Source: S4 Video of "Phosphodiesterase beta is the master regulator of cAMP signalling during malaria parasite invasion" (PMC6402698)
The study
The authors use a rapamycin-inducible DiCre recombinase to remove the catalytic domain of PDEβ, an enzyme that breaks down cyclic nucleotides, and test what it does in the blood stages of the parasite, grown in human red blood cells (erythrocytes).

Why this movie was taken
It is the second of two control recordings (replicate 2). The parasites are the PfPDEβΔcatHA line, mock-treated with DMSO, so the floxed gene is not excised and they serve as wild type. Purified segmented schizonts (the mature stage that contains merozoites) were filmed with erythrocytes in a viewing chamber, by widefield microscopy with a 100x oil objective. Single panel, greyscale, no fluorescent marker. The methods give one image every 150 ms for 8 min; the file has fewer distinct frames. The printed clock, read as h:mm:ss, runs from 0:02:59 to 0:11:20. Scale bar 5 µm.

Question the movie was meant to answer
How do merozoites of the control line interact with the erythrocytes around them, and what happens to each over the recording?

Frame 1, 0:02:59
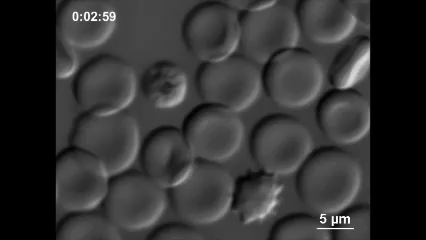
A mature *Plasmodium falciparum* schizont sits among uninfected human erythrocytes and is still intact, so egress has not begun. It is about 6 µm across, smaller than the roughly 8 µm erythrocytes around it, and its lumpy relief fits tightly packed merozoites. The dark central pit is probably the residual body with its haemozoin crystal.

In other work, rising cGMP activates the kinase PKG, which triggers protease release and rupture of the vacuole and host membranes. Freed merozoites then have minutes to attach to an erythrocyte, deform it, reorient apically, form a tight junction and enter using their actomyosin motor. cAMP and its kinase PKA support invasion, partly by phosphorylating the adhesin AMA1. PDEβ breaks down cyclic nucleotides and so should keep these signals in bounds. Here DMSO leaves the gene intact, so this movie provides the normal sequence against which loss of PDEβ can be judged.

Most neighbouring erythrocytes are smooth discs, and no free merozoite is evident. One cell is already a spiky echinocyte. Invasion often causes this shape, but so do ageing and handling; since it precedes egress from this schizont, it cannot be counted as a response to its merozoites. The folded erythrocyte just below the schizont is likewise deformed beforehand.

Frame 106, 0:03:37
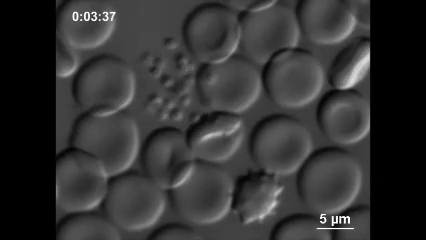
The schizont has egressed, and its merozoites are already deforming erythrocytes. It is intact at 0:03:22, merozoites stream out of one side at 0:03:23, and by 0:03:24 about twenty lie in a loose cluster displaced a few micrometres toward the neighbouring erythrocytes. So rupture took about a second, and the one-sided release fits reports from other work that pressure and outward curling of the host membrane expel merozoites.

By 0:03:29 one merozoite sits on the face of the previously smooth erythrocyte below and to the right of the schizont, and a crease forms beside it. The crease eases at 0:03:33, then returns by 0:03:37 as a deep fold, with more small bodies along the near edge, so this host is pulled in bouts. The erythrocyte above it also has a merozoite at its margin and a local indentation. Such strong, early deformation is usually attributed to EBA and Rh ligands binding receptors while the actomyosin motor pulls on the membrane, so these merozoites are probably motile and adhesive. No entry is visible yet. Erythrocytes beyond the merozoites' reach keep their shape, which argues for a contact-dependent response.

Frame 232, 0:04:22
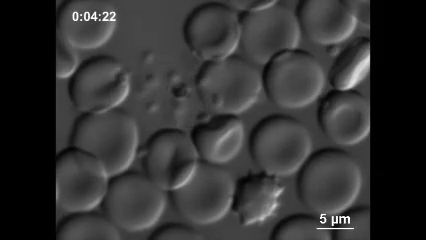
The merozoites have moved from release to host contact, and one gives a first candidate for entry. On the erythrocyte below the cluster, which had relaxed by 0:03:44, a merozoite holds one spot on the face to within half a micrometre. From then it shrinks and fades steadily, until it is lost at about 0:04:03, as a fold deepens beside it. The host narrows by about a quarter by 0:04:10 and is now cupped. Fading at a fixed site into a deepening fold fits internalisation, which takes about 10 s in other work (PMC4344246), but the fold could also be hiding the parasite. A merozoite on a more distant erythrocyte behaves differently: it shifts by micrometres across the face and fades within about ten seconds without denting the host, so it probably drifts overhead.

The left-hand erythrocyte is smooth until a merozoite reaches its edge at about 0:04:05; a groove starts there near 0:04:15 and runs deep by 0:04:22. This delay supports contact-dependent deformation. A merozoite also reaches the left margin of the already folded erythrocyte by 0:04:10.

The free cluster thins from about twenty to a handful, leaving a dark clump that is probably the residual body with its haemozoin. Small bodies now also lie by erythrocytes at the far right, either dispersed merozoites or arrivals from another schizont.

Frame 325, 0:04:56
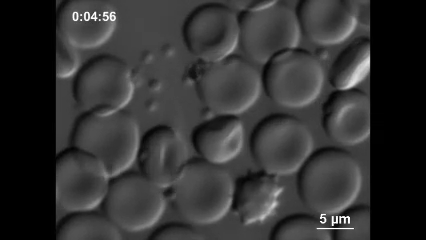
The erythrocytes show that strong deformation can relax without visible entry. The left-hand cell is grooved and pulled to a point at 0:04:28, yet by 0:04:33 its outline is smooth while two merozoites still sit outside its edge. Their pull has slackened and the spectrin skeleton springs the membrane back. That could mean failure, but in other work a resting phase also separates deformation from entry (PMC4344246). The merozoites stay near that edge to 0:04:56, with at most a weak further pucker.

The already folded erythrocyte below the old schizont site now responds sharply. With a merozoite already on its left margin, it gains a small body at its upper edge at 0:04:45. That body is on its face by 0:04:49, and a jagged furrow runs from it at 0:04:50 to 0:04:52. The furrow eases at 0:04:53, then the cell narrows and elongates by 0:04:56. Renewed motor-driven pulling is likely, perhaps with tilting; no entry is resolved.

Two more hosts deform. The far-right erythrocyte creases from 0:04:23, relaxes by 0:04:45 and creases again by 0:04:56. The upper erythrocyte, with small bodies against its lower edge, puckers there at about 0:04:49. A small body crosses a disc further right without denting it. The dark residual clump has drifted against an erythrocyte, probably passively.

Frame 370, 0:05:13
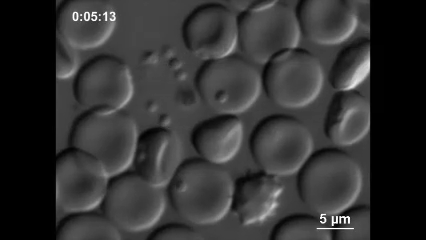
The merozoites are sampling hosts, and contact alone does not deform them. One leaves the gap above the cupped erythrocyte and moves from the rim onto the face of the cell above, about 2.5 µm between 0:05:02 and 0:05:13. Another moves from a gap onto the lower central erythrocyte. Neither host folds, so these contacts are probably weak or too recent for EBA/Rh ligands to engage strongly. Active gliding and passive rolling or drift both fit.

Two other erythrocytes do deform. The folded one stays narrow and furrowed, with a merozoite still on its left side and another reaching its top by 0:05:11. The one at the far right, with small bodies along its near edge, develops a deeper ridge and narrows by about 1 µm, consistent with sustained pulling there.

The left-hand erythrocyte stays smooth in outline apart from the contact site. One merozoite moves away from that edge by about 0:05:03, while a small bump left there shrinks until it is nearly flush at 0:05:13. The bump may be a membrane point relaxing after detachment or a second parasite sinking in; the two cannot be separated here. The dark clump swings free and blurs, supporting passive drift. No entry is resolved.

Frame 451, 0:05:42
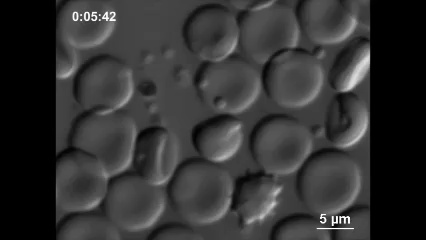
The far-right erythrocyte now gives another candidate for entry. Until 0:05:17 it carries a ridge with small bodies along its near edge; by 0:05:22 it has become a deep cup, and a merozoite-sized body stays in the pocket to 0:05:42. A merozoite may have reoriented and begun forming a tight junction, drawing the host membrane around itself. But the folded cell could simply have tipped with an attached merozoite, or the body could be a kink in the fold, and internalisation is not resolved.

Elsewhere, contacts differ in hold. The merozoite on the cell above the cupped erythrocyte remains within about 1 µm, so it is probably attached, yet the host does not fold. On the lower central erythrocyte a merozoite fades and reappears at different sites, then is lost without denting the host, suggesting loose rolling or drift overhead.

Merozoites are again visible between the right-hand erythrocytes from about 0:05:26, after none was clear there for some ten seconds. One touches a smooth rim by 0:05:42, without deforming it so far. The cupped erythrocyte gains a small crease at its tip, possibly a fresh contact.

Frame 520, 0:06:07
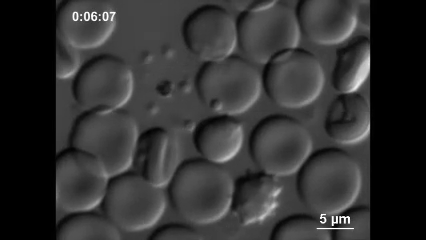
The merozoites are still engaging fresh hosts more than two and a half minutes after egress, and the right-hand erythrocytes show how much the outcome varies. One merozoite leaves the smooth rim it was touching without having dented it. A small body, probably the same one, lies beside the tilted neighbour at 0:06:03, and by 0:06:07 that cell's previously smooth edge is notched. Deformation within about four seconds suggests strong adhesion and motor-driven pulling.

The deep-cupped erythrocyte below gains a second merozoite at its margin by 0:05:46. That body blends into the folds by 0:05:54, and by 0:06:07 the pocket has become a branched crease. Continued pulling or progress toward entry both fit, but the cell may also be rotating, and internalisation is still unresolved.

The central cupped erythrocyte loses most of its tip crease, but it does not regain its disc. It becomes a compact, smooth, strongly curved body, about a quarter narrower than before egress. This looks like rounding up after an invasion attempt rather than elastic recoil; lost membrane area or water could explain it. A merozoite sits at its left edge from 0:05:58. The merozoite on the cell above stays put without folding its host: attachment persists without strong deformation.

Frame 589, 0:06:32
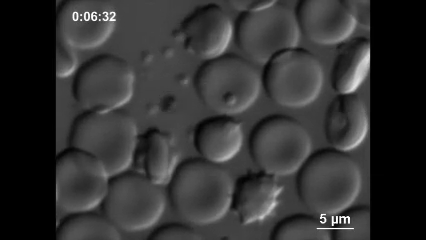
Two erythrocytes that merozoites contacted earlier now begin to change as whole cells. The upper one, above the central merozoite-carrying cell, has had bodies against its lower edge and a ruffled lower face. It gains a dark notch at its lower left margin by about 0:06:12 and then narrows, from about 6.9 to 5.8 µm across by 0:06:32, with more strongly curved sides and small bumps on that side. Local pulling may contribute, but contraction of the whole cell fits the onset of an echinocyte-like response better. The folded erythrocyte near the old schizont site turns jagged only between 0:06:28 and 0:06:32. This could be renewed pulling or the start of echinocytosis, which in other work often follows rhoptry discharge or entry, but no entry is seen in either cell.

The merozoite on the central cell moves to its lower rim by 0:06:23 and is back on its face by 0:06:28. It is therefore less fixed than I suggested: it glides or rolls, or rides on a rocking host, still without denting it.

The far-right pocket opens into an oval hollow, with a rounded feature inside. That could be a lodged merozoite or folded membrane. A small body visits its edge from 0:06:20 to 0:06:23, then is lost.

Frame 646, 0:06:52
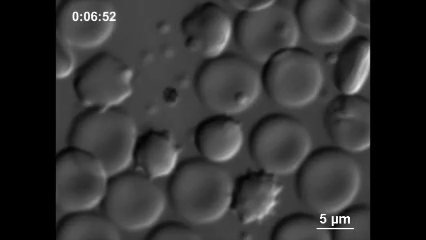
Echinocytosis is spreading among erythrocytes that merozoites engaged earlier. The left-hand cell, smooth at 0:06:32, gains corners from about 0:06:39 and is scalloped by 0:06:52, with a prominent bump on the side where merozoites had pulled. The folded cell near the old schizont site also widens into a rounded, spiky body, favouring echinocytosis over renewed pulling. The upper cell, already contracting, stays compact and lobed, about a fifth narrower than at first. Unvisited neighbours stay smooth, arguing against a general medium effect.

In other work echinocytosis starts about half a minute after a merozoite is inside, but it also follows when entry is blocked after rhoptry discharge (PMC4344246). The spiking therefore suggests that these hosts were committed to by a parasite, without showing that one entered. For the left-hand cell the delay from first contact is about two and a half minutes, so the trigger probably came well after that first pull.

The far-right erythrocyte springs from a narrow cup to a broad disc between 0:06:39 and 0:06:42, leaving only a crease, so the pocket was largely a reversible fold. Its tilted neighbour loses its notch. The merozoite on the central cell creeps toward the rim, still without denting it.

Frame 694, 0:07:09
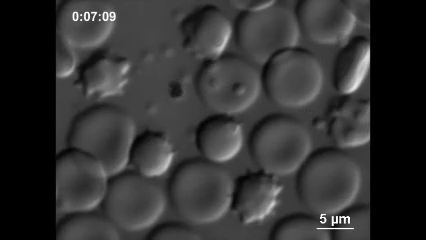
Echinocytosis is now advancing in the erythrocytes that merozoites handled first. The left-hand cell keeps broad corners until about 0:07:01, then crenates all round by 0:07:04 and ends smaller, with sharp spikes. The folded cell near the old schizont site becomes rounder and shorter-spiked, resembling a sphero-echinocyte. Calcium entry opening Gardos K⁺ channels, with water loss, is a plausible cause, as is altered bilayer balance after rhoptry discharge. Neither shape proves that a parasite is inside.

The far-right erythrocyte changes abruptly. It carries only a crease until about 0:07:04, while a small body moves along the gap on its near side; between 0:07:06 and 0:07:09 its surface crumples. The crumpling spreads across the whole face, and the body stays beside the margin rather than in the folds. That favours a sudden onset of echinocytosis over a local pull, although a contribution from this contact cannot be excluded.

The central cell's merozoite shifts back from the rim, and a second body appears on its face by 0:07:06, yet the host stays undented. Another body crosses the neighbour above and is lost by 0:07:01 without deforming it. Contact alone still does not predict a response.

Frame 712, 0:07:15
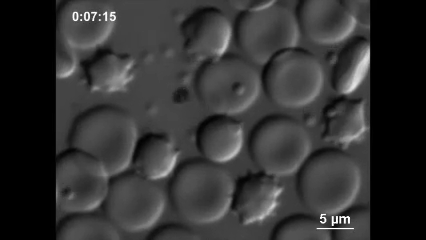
The far-right erythrocyte is now becoming an echinocyte. It stays crumpled, with a rounded lower border, until 0:07:11, then draws in between 0:07:11 and 0:07:12 to a smaller, angular body with corners all round, which persists to 0:07:15. The nearest visible merozoite lies in the gap beside it, not attached, which strengthens the reading of the crumpling as the onset of this change. Rhoptry discharge or entry during its earlier long contacts could have triggered ion and water loss, but no internalised parasite is resolved.

Merozoites are still sampling hosts. One passes from the rim of the upper-right erythrocyte to the side of the tilted cell by 0:07:15, and another appears at the edge of the lower-left erythrocyte from 0:07:11 and reaches its face by 0:07:14. Neither host dents, and the second body on the central cell is lost by 0:07:10, fitting weak contacts or drift this late after egress.

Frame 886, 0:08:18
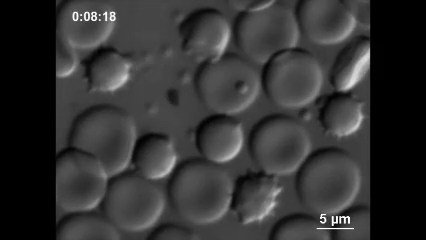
The contacted erythrocytes are passing from echinocytes to sphero-echinocytes. The far-right cell is angular at 0:07:37, compact by 0:07:58 and nearly round with short spikes by 0:08:18. The left-hand cell rounds up too, and the one near the old schizont site loses much of its remaining spiking. Continued ion and water loss or membrane-area loss could each contribute. The echinocyte present before egress keeps its long spikes, so not every spiky cell is progressing. No internalised parasite is resolved.

Merozoites still visit hosts nearly five minutes after egress, but without denting them. On the smooth right-hand disc, one lies on the face at 0:07:47 and 0:07:58; a body, probably the same one, is at the lower rim at 0:08:08 and off the cell by 0:08:18. Another briefly reaches the neighbour above. In other work merozoites lose invasiveness within minutes, so these may be spent, though weak contact or drift also fits. The central cell's merozoite stays put, suggesting stable attachment without entry.

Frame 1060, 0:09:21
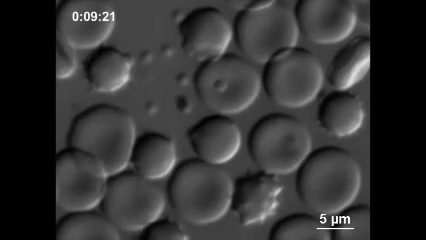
A late contact may be deforming the once-cupped central erythrocyte, which is already a smooth, compact body. A small body has sat beside its left edge for some three minutes, and the host stays round there until about 0:09:12; the edge then starts to rise, and by 0:09:21 it is drawn into a point and the body is no longer distinct. Merozoite pulling nearly six minutes after egress would fit, as would the first corner of echinocytosis. The dark clump touched this body shortly before and moves off as the point forms, so passive traction is also possible, though no tether is seen. Entry is not resolved.

The merozoite on the cell above travels along an arc across the face between 0:09:00 and 0:09:10, ending nearly 3 µm away, without denting it. It can be followed almost continuously, so this is probably one parasite rolling or gliding, and my suggestion of stable attachment is weakened. Other bodies visit neighbouring discs briefly, also without deforming them.

Meanwhile an erythrocyte at the lower edge of the field roughens from about 0:08:32 and is compact by 0:08:50, probably a new echinocyte. A small body brushed its visible edge near 0:05:58, but most of the cell is out of view, so its trigger is unknown. The left-hand and far-right cells keep short spikes and are nearly round.

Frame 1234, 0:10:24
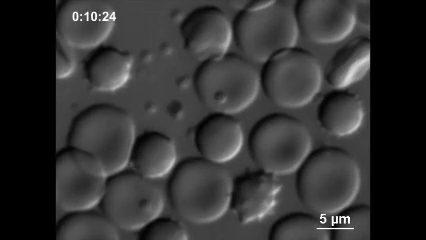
The once-cupped central erythrocyte recoils: its pointed left edge is smooth and round by 0:09:32 and stays so to 0:10:24, while a small body sits just outside, from at least 0:09:41. A brief merozoite pull or tether that slackened fits best, so my alternative of a first echinocytic corner is weakened. This contact has not visibly led to entry.

Other late contacts leave their hosts undented. The merozoite on the cell above shifts toward the lower rim by 0:09:32, then barely moves, suggesting renewed hold without productive invasion. The body on the right-hand disc is gone by 0:09:41, and another appears on the lower-left erythrocyte at 0:10:24. Several merozoites in the old schizont area hold their positions for the whole minute, so they are probably spent and stuck to the glass.

The lower-edge erythrocyte loses its projecting spike and rounds up, whereas the left-hand and far-right cells change little, still keeping short spikes. The echinocyte response is therefore slowing in the cells affected earlier. No intracellular parasite is resolved.

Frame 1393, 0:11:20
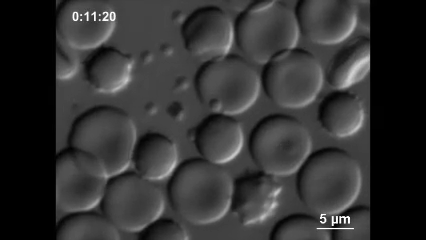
Nearly eight minutes after egress, the remaining merozoites still touch hosts but no longer deform them. On the lower-left erythrocyte, a body wanders from the face to the rim and gap between 0:10:29 and 0:10:46, back over the upper face, and is gone by 0:10:55, so it probably drifted or rolled without forming a tight junction; slow gliding is possible. The merozoite on the cell above the once-cupped one jumps to the lower rim between 0:11:02 and 0:11:05. My inference of renewed hold there is weakened: the attachment was loose or host-dependent. Faint bodies also cross two right-hand discs without denting them.

Most compact, short-spiked cells barely change, and untouched discs stay smooth, so the echinocyte response has plateaued. The upper cell is the exception: it is about half a micrometre broader than at its most contracted and less strongly curved, which may be early recovery, though tilting could contribute. In other work invaded cells regain their discs only after 5 to 10 minutes (PMC4344246), so little recovery is expected yet. Control merozoites therefore egressed, strongly deformed early contacts and were followed by echinocytosis. That fits invasion or rhoptry discharge in some hosts, but the movie never resolves an intracellular parasite, so it cannot count successful invasions.

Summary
The mature schizont is intact at 0:03:22 and ruptures within about a second, releasing about twenty merozoites. In other work, PKG-driven protease release opens the surrounding membranes, and merozoites then attach, pull on the host, form a tight junction and enter. Here, contacted erythrocytes buckle within seconds (0:03:29–0:04:56), probably through adhesin binding and the actomyosin motor. Some spring back, as the left-hand cell does by 0:04:33, but on the erythrocyte below the cluster a merozoite fades at one spot into a deepening fold (0:03:44–0:04:03), and that host then rounds up. Strong deformation recurs on the right until about 0:06:07, while other contacts leave hosts undented.

A slower response follows. The upper cell contracts from about 0:06:12, the folded cell near the old schizont site crenates from about 0:06:30, the left-hand cell from 0:06:39 and the far-right cell at 0:07:08–0:07:12. They are compact by 0:08:18, consistent with ion and water loss or membrane remodelling. Most cells without visible contact stay smooth discs. By 0:11:20 the response has plateaued, the upper cell has widened a little, and several merozoites remain outside, probably spent.

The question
The movie answers this partly. Control merozoites egress, attach, and strongly deform several erythrocytes; other contacts are weak and brief, or long but without effect. Deformation shows at 0:03:37, 0:04:22 and 0:05:13, and lasting contact without it on the central cell from 0:05:03 to 0:11:20. Three engaged erythrocytes become compact and spiky, a fourth compact and lobed, and a fifth, the entry candidate, a smooth sphere-like body; none returns to a disc. The other control recording shows the same order of deformation, spiking and rounding. About eight merozoites are still visibly outside at the end; the rest entered, drifted off or left focus. In other work strong deformation goes with invasion, but echinocytosis can also follow rhoptry discharge without entry (PMC4344246). No intracellular parasite is resolved, so invasion is likely in at least one host but uncounted. With one egress and no mutant here, PDEβ's role cannot be judged.

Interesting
1. The left-hand erythrocyte is first pulled at about 0:04:15 and relaxes by 0:04:33, but spikes only from 0:06:39. Published delays are about half a minute after internalisation is complete (PMC4344246), so either entry came later than the pulling or the trigger acted slowly, for example rhoptry discharge or calcium entry. The delay from contact is clear, the cause uncertain. Calcium imaging with cytochalasin D or an AMA1–RON2 blocker could separate discharge from entry.

2. The once-cupped central erythrocyte is the host in which a merozoite faded at a fixed site. It narrows by about a quarter by 0:04:10 and becomes a nearly smooth, sphere-like body without spiking. Lattice light-sheet work finds that invaded cells lose surface area and begin rounding immediately after invasion (PMC8206130), and not every invasion is followed by echinocytosis (PMC4344246), so entry without spikes is plausible. I am confident of the shape change, less so of entry; folding and tilting explain part of the early narrowing. Three-dimensional imaging with membrane and parasite dyes would settle it.

3. A merozoite, or successive ones, stays on the neighbouring erythrocyte for about six minutes without denting it, moving nearly 3 µm at 0:09:00–0:09:10. The parasite may be spent, or the host poorly receptive; confidence is low. Tracking labelled merozoites, staining AMA1 release and comparing host receptor levels would test this.

